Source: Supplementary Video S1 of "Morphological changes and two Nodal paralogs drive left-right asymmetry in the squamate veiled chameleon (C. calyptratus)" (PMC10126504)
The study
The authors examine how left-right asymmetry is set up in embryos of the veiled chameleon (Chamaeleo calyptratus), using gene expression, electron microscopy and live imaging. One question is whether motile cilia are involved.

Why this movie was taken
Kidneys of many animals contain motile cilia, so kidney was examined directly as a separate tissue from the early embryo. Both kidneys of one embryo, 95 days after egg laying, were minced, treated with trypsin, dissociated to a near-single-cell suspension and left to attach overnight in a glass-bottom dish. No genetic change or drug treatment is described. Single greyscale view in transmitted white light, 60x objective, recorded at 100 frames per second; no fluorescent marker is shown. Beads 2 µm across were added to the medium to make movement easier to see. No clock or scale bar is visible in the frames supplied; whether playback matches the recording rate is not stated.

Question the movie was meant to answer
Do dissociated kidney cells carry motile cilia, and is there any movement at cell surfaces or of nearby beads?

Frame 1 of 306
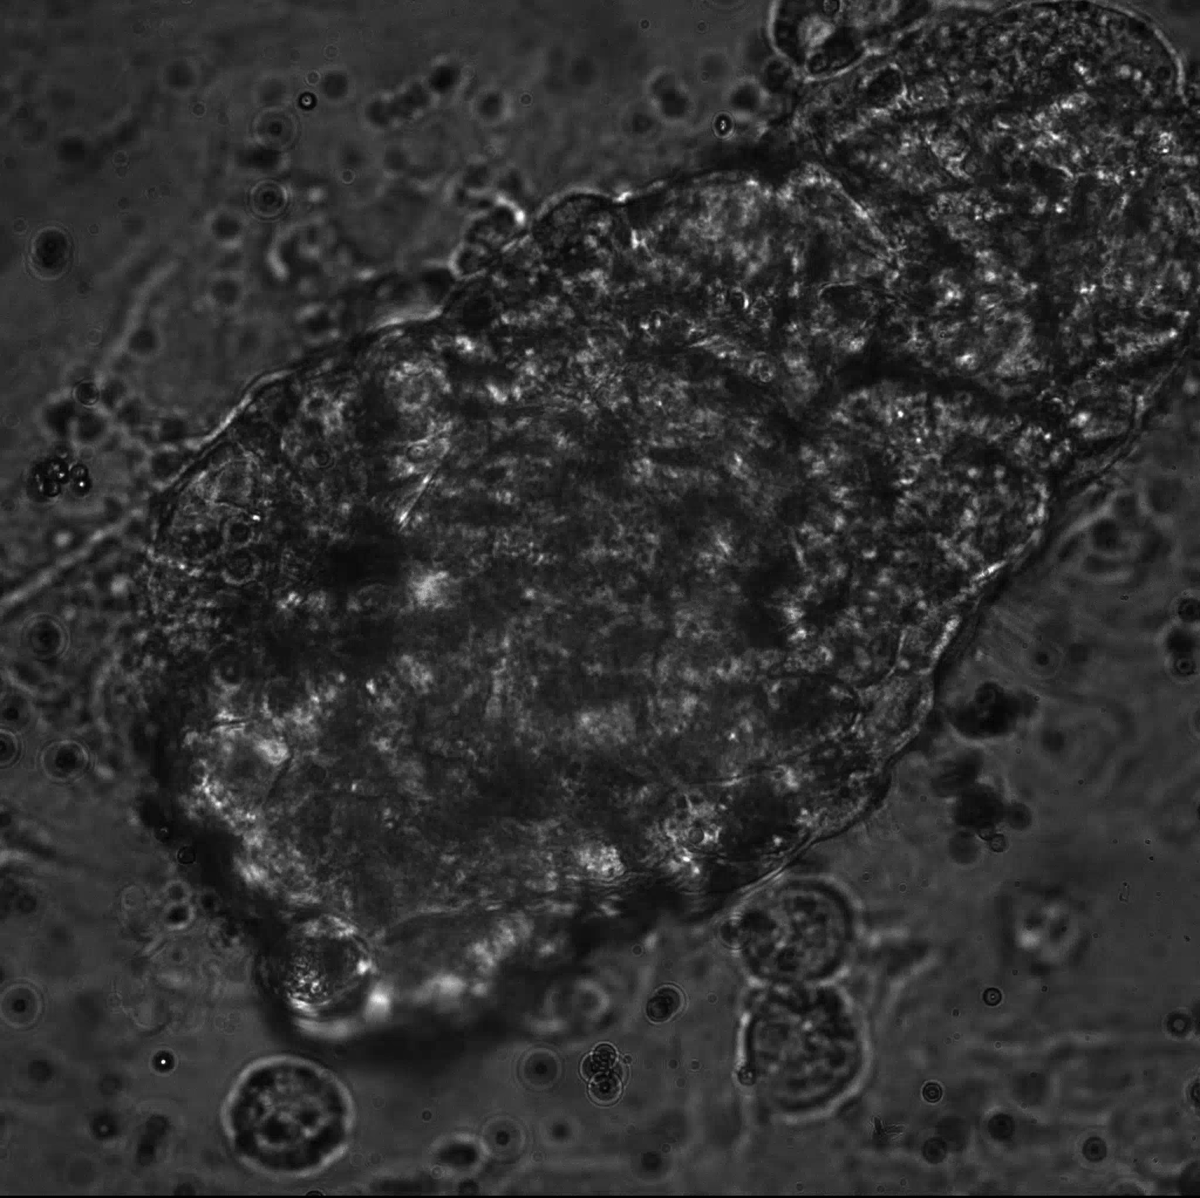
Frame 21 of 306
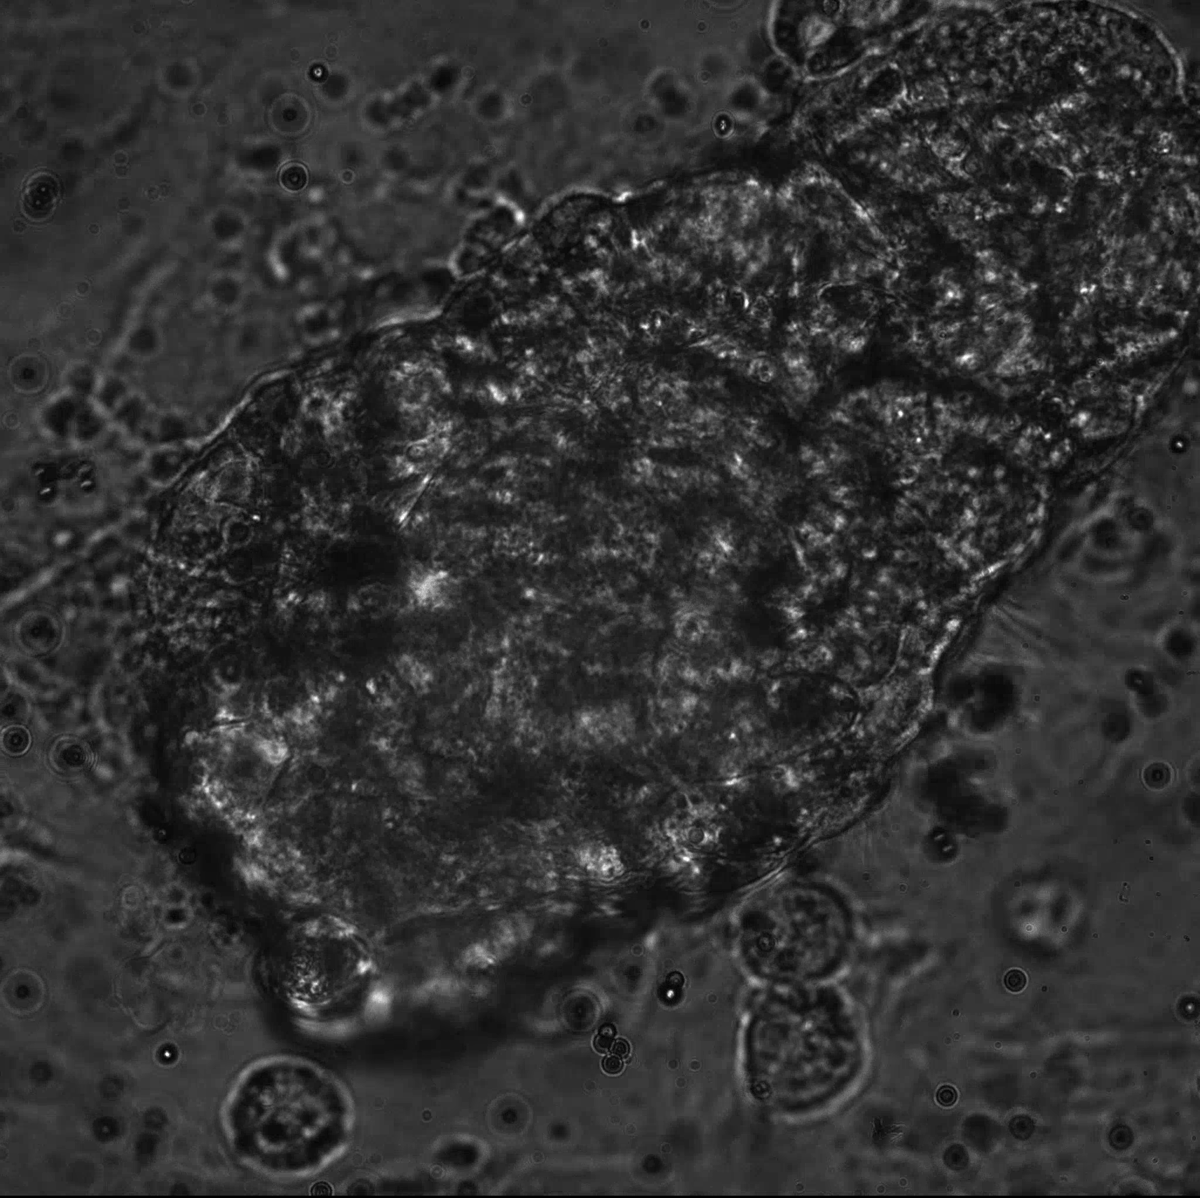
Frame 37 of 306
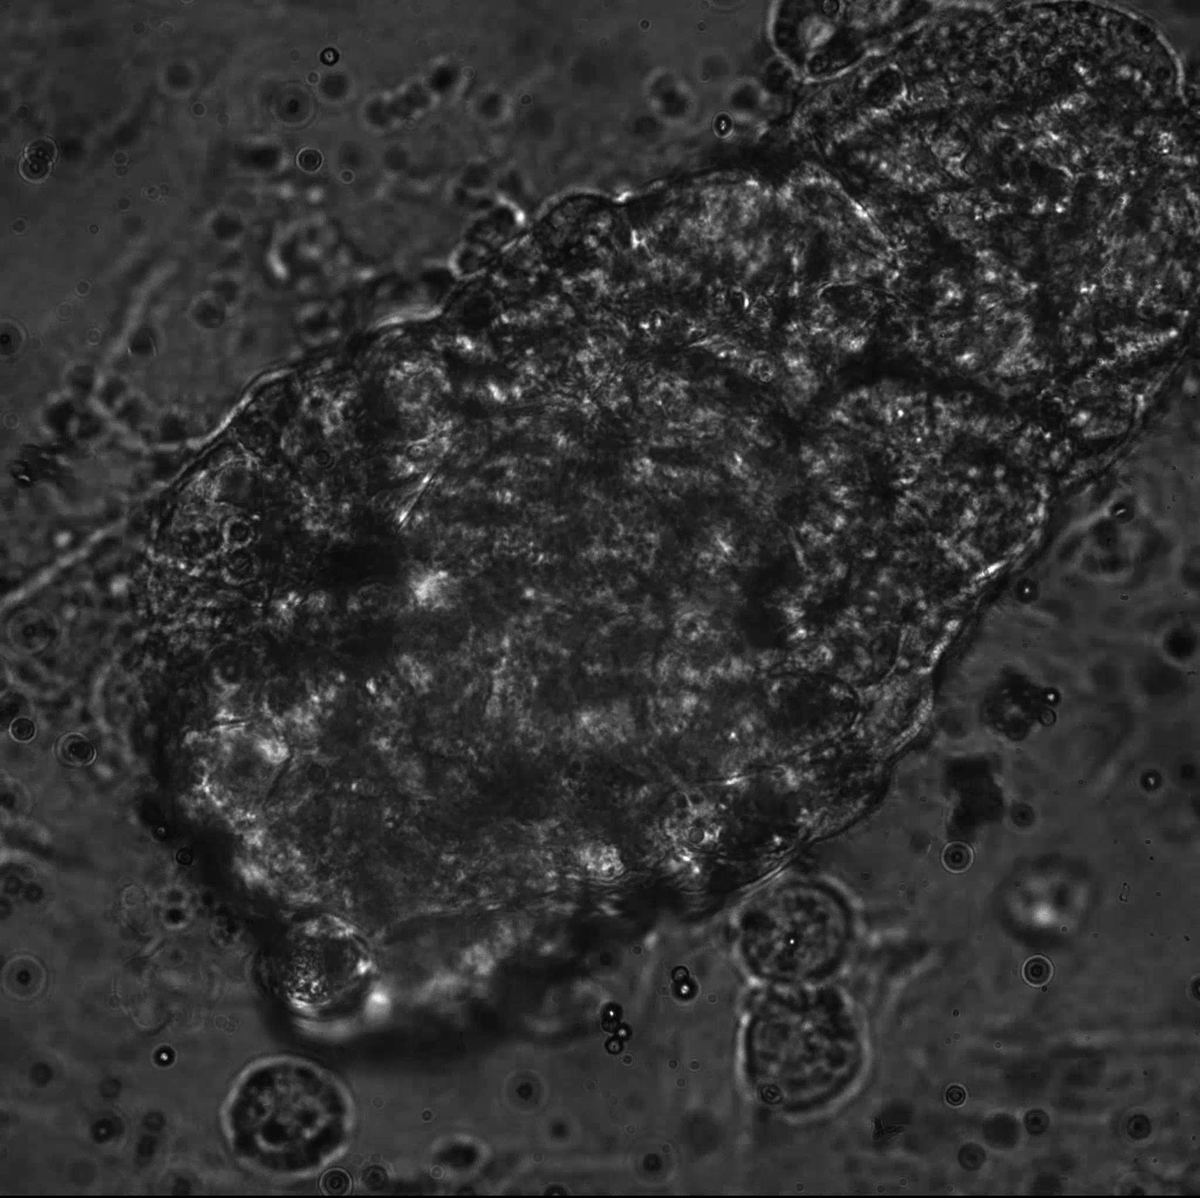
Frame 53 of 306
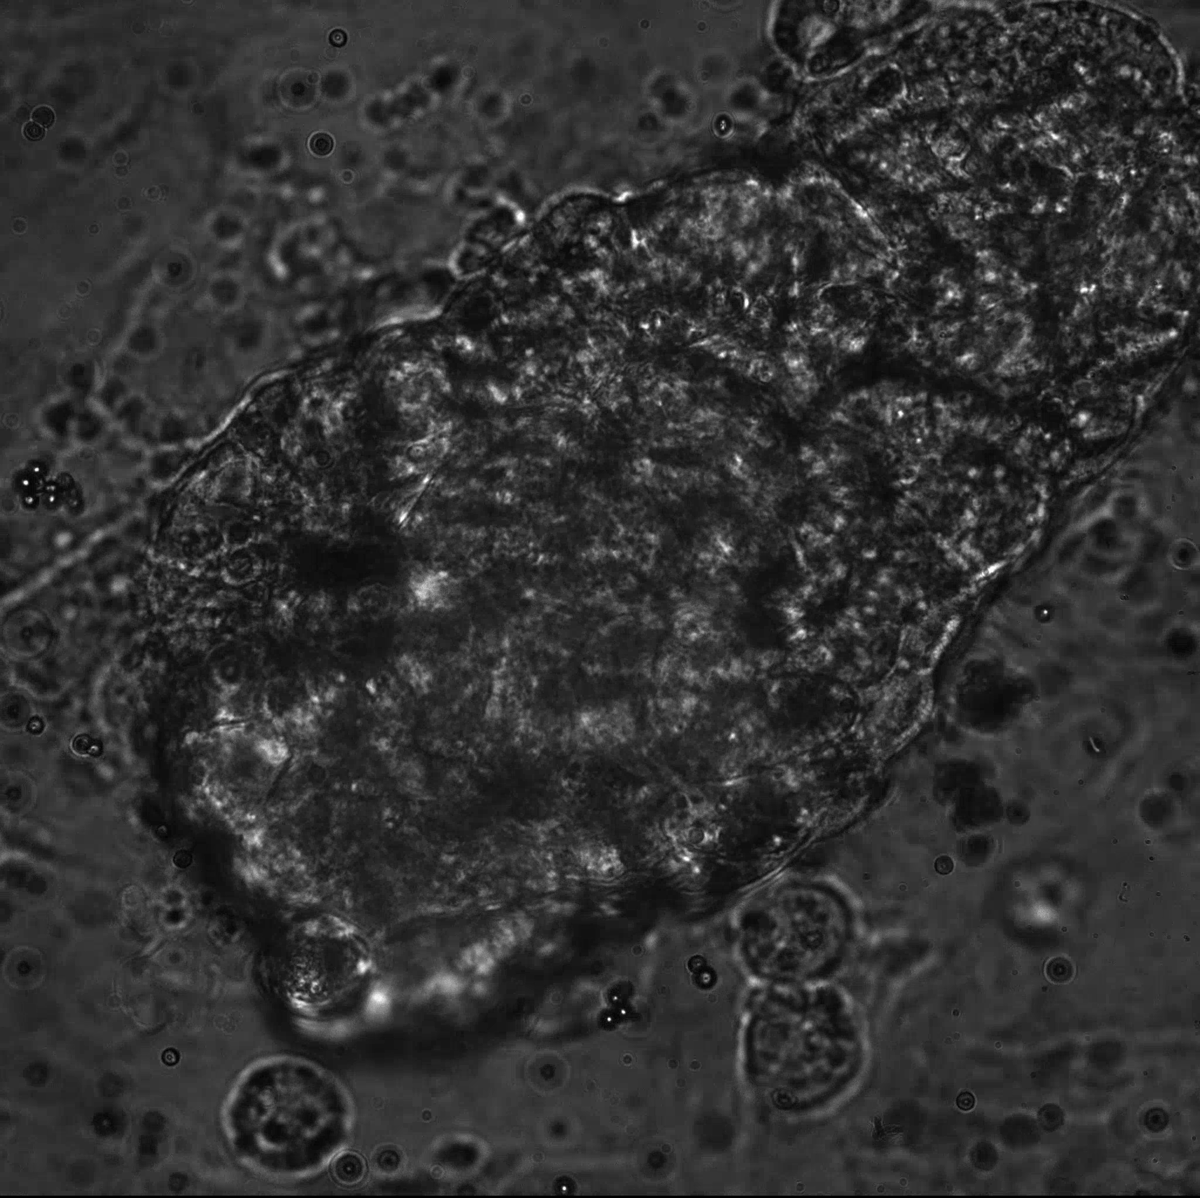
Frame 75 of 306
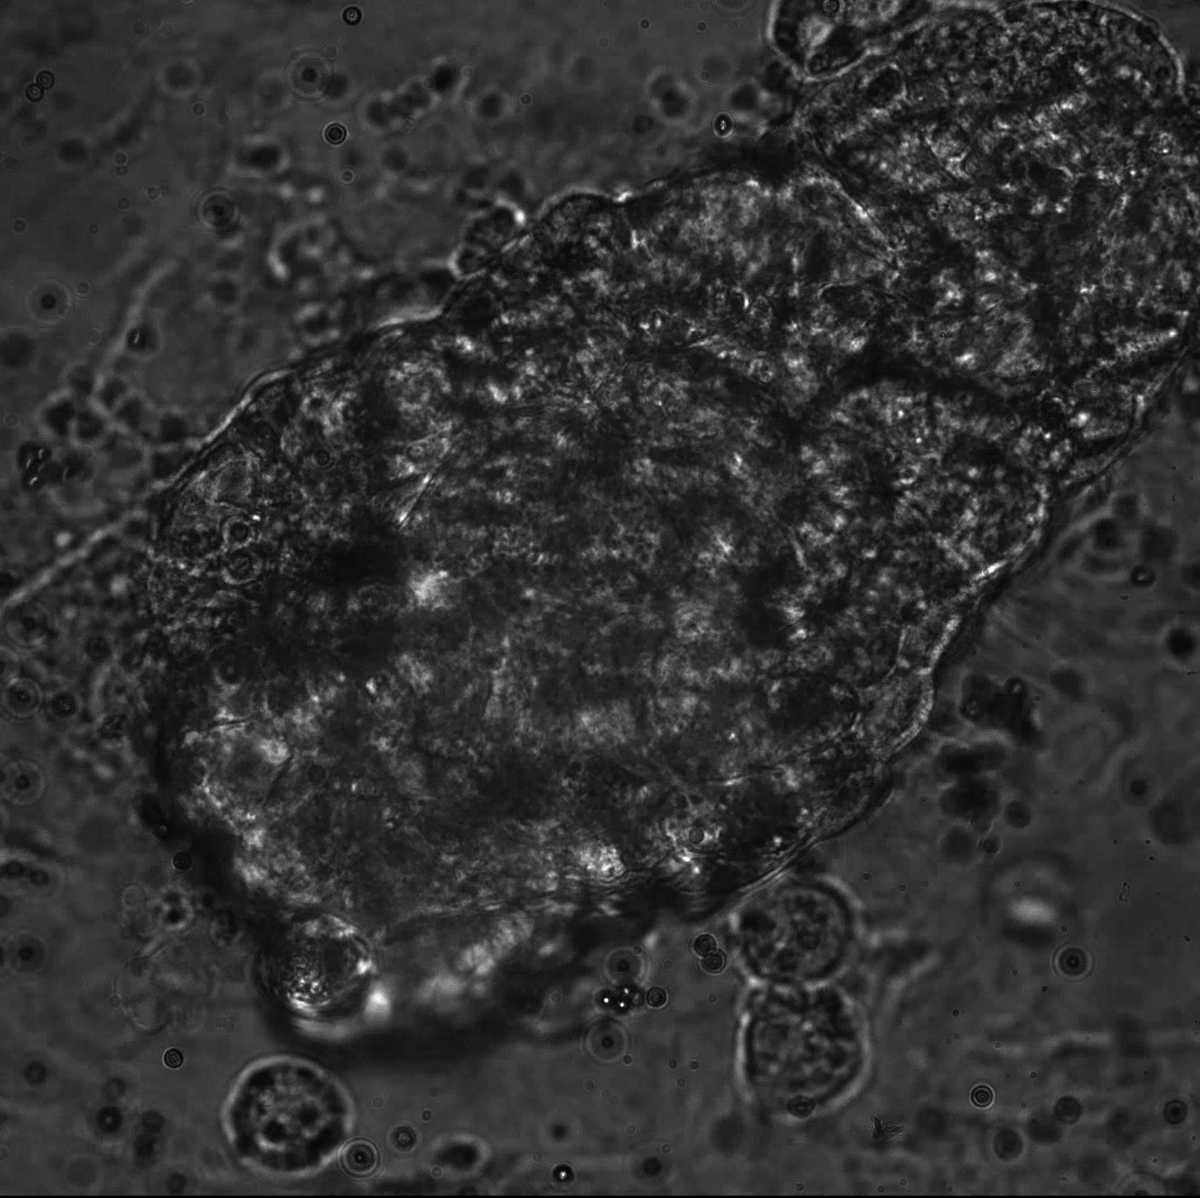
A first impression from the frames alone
Late-embryonic chameleon kidney tissue carries working motile cilia, so the species keeps a functional ciliary motor whatever happens in its left-right organizer. Seen: fine shafts rooted on a stationary border splay, arch, shorten and reappear throughout, while beads near them move far faster than distant ones. Established: axonemal dynein bends motile cilia, and some vertebrate nephrons contain multiciliated cells. Inference: if the early embryo proves to lack motile cilia, a species-wide loss of motility machinery would not explain it; regulation specific to the organizer would. The movie does not test the early embryo. There is no marker or inhibitor, and only one fragment is shown.

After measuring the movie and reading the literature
Chameleon kidney cells carry beating cilia (authors' result)
One piece of late-embryonic chameleon kidney carries a tuft of beating cilia that churns the beads beside it, as the authors themselves report, so this animal can build working cilia later even though none were found in the early embryo.

What is missing comes first. Nobody blocked dynein or fixed the tissue as a control, kidney cilia were not shown by electron microscopy, and I could not measure a beat rate. The claim rests on one tuft, on one fragment, from one embryo.

Within those limits the observation holds. Fine shafts stand on a border of the fragment that moves by about a pixel at most. From one distinct image to the next they straighten, splay, curve and foreshorten, early and late in the movie. In nine of nine windows spanning the file the tuft loses its pattern between images more than tissue, a static cell or distant medium does. Of 361 tiles across the field, only the bead cluster at the left edge changes faster; no shafts can be resolved there.

The bead evidence is weaker than I first thought. Bead clumps beside the tuft plainly tumble. But my first near-tuft step, 14.4 pixels, is matched by tracking shuffled frames (14.2), so it means only 'too fast to follow'. With clumps left out, steps are 8.6 pixels within 100 pixels of the tuft and about 2 everywhere beyond. In time blocks the near-far difference always has the same sign but is slight in three of six. A supposedly quiet flank was also active. Stirring is real but short in range, and not limited to one spot.

Active motile cilia remain by far the best reading. The source paper says so: its video legend reads 'long tufts of motile cilia', and the text says imaging confirmed them. Figure 4V shows an Arl13b-stained kidney tuft. FoxJ1 is clear in the later kidney, Dnah11 faint there and strong in the otic vesicle. Both are reported absent during left-right patterning, and organizer cilia are 9+0 without dynein arms.

The first reader's inference then splits. That the species has not lost the machinery follows well. That the control is specific to the organizer does not: both genes were undetected across the early embryo, so a programme that simply starts later would look the same. No data here separate site from stage.

The nearest paper is the source itself. Chicken shows a similar contrast, with low FOXJ1 and no motile cilia in the node but motile cilia in choroid plexus, and ciliated nephron segments are ordinary in fish and amphibians. The other movies cannot repeat the test. The finding is true, expected and already stated by its authors.

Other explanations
1. Passive shafts in external flow or vibration: tuft decorrelates in 9 of 9 windows while static cell, tissue and distant medium stay correlated; free beads are slow beyond 100 px; against it there is no fixed or inhibited control; about 2%. 2. Codec, doubled-frame or focus artefact: doubling is real, but shapes change between distinct images with shaft detail and the same codec leaves other regions correlated; under 1%. 3. Attached microbes: tuft stays rooted throughout, medium held antibiotics, and the paper stains Arl13b tufts on these cells; about 1%. 4. Ciliated duct tissue carried over in dissection: not excluded by the movie; kidney FoxJ1 signal argues against; would change tissue of origin, not species capacity; about 5%. 5. Organizer-specific motor parts lost: Dnah11 is present and expressed later, other parts untested; about 5%. 6. Stage rather than site controls the absence: not excluded, about even with organizer-specific regulation.

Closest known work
Nearest: PMC10126504 (source, opened): same movie, tissue and conclusion; left over are only the bead and persistence measurements and the explicit regulatory corollary. PMC4314677 (opened): chicken node has low FOXJ1 and no motile cilia while choroid plexus has them; same contrast in a bird, different tissue. PMC9598534 (opened): ciliated nephron neck segment in bichir, similar in amphibians, reduced or absent in mammals; fixed histology. PMC9844391 (opened): zebrafish renal multiciliated cells; no reptile match. PMC9634164 (opened): turtle and gecko Nodal, cites Kajikawa 2020; passages read do not address kidney cilia. PMC13108046 (opened): turtle metanephros, no match for cilia. PMC7043131 (abstract only): birds and reptiles do not rely on cilia flow. Kajikawa 2020 itself was not opened.

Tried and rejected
Bead speed near the tuft from a check: withdrawn as a speed, because shuffled frames give the same step. Spearman gradient from a check: withdrawn for the same reason. Beat frequency: flat spectrum, doubled frames, unknown playback rate. Kymograph: flicker, no clean waves. Single quiet-flank transect: not quiet; replaced by 361 tiles. Shafts at left cluster: none resolved. Bottom site near x 650, y 1000: slow drifting beads, no shafts. Looped segments: none at sampled frames. Searches for reptile kidney multiciliated cells found none beyond the source, which does not show absence in print.

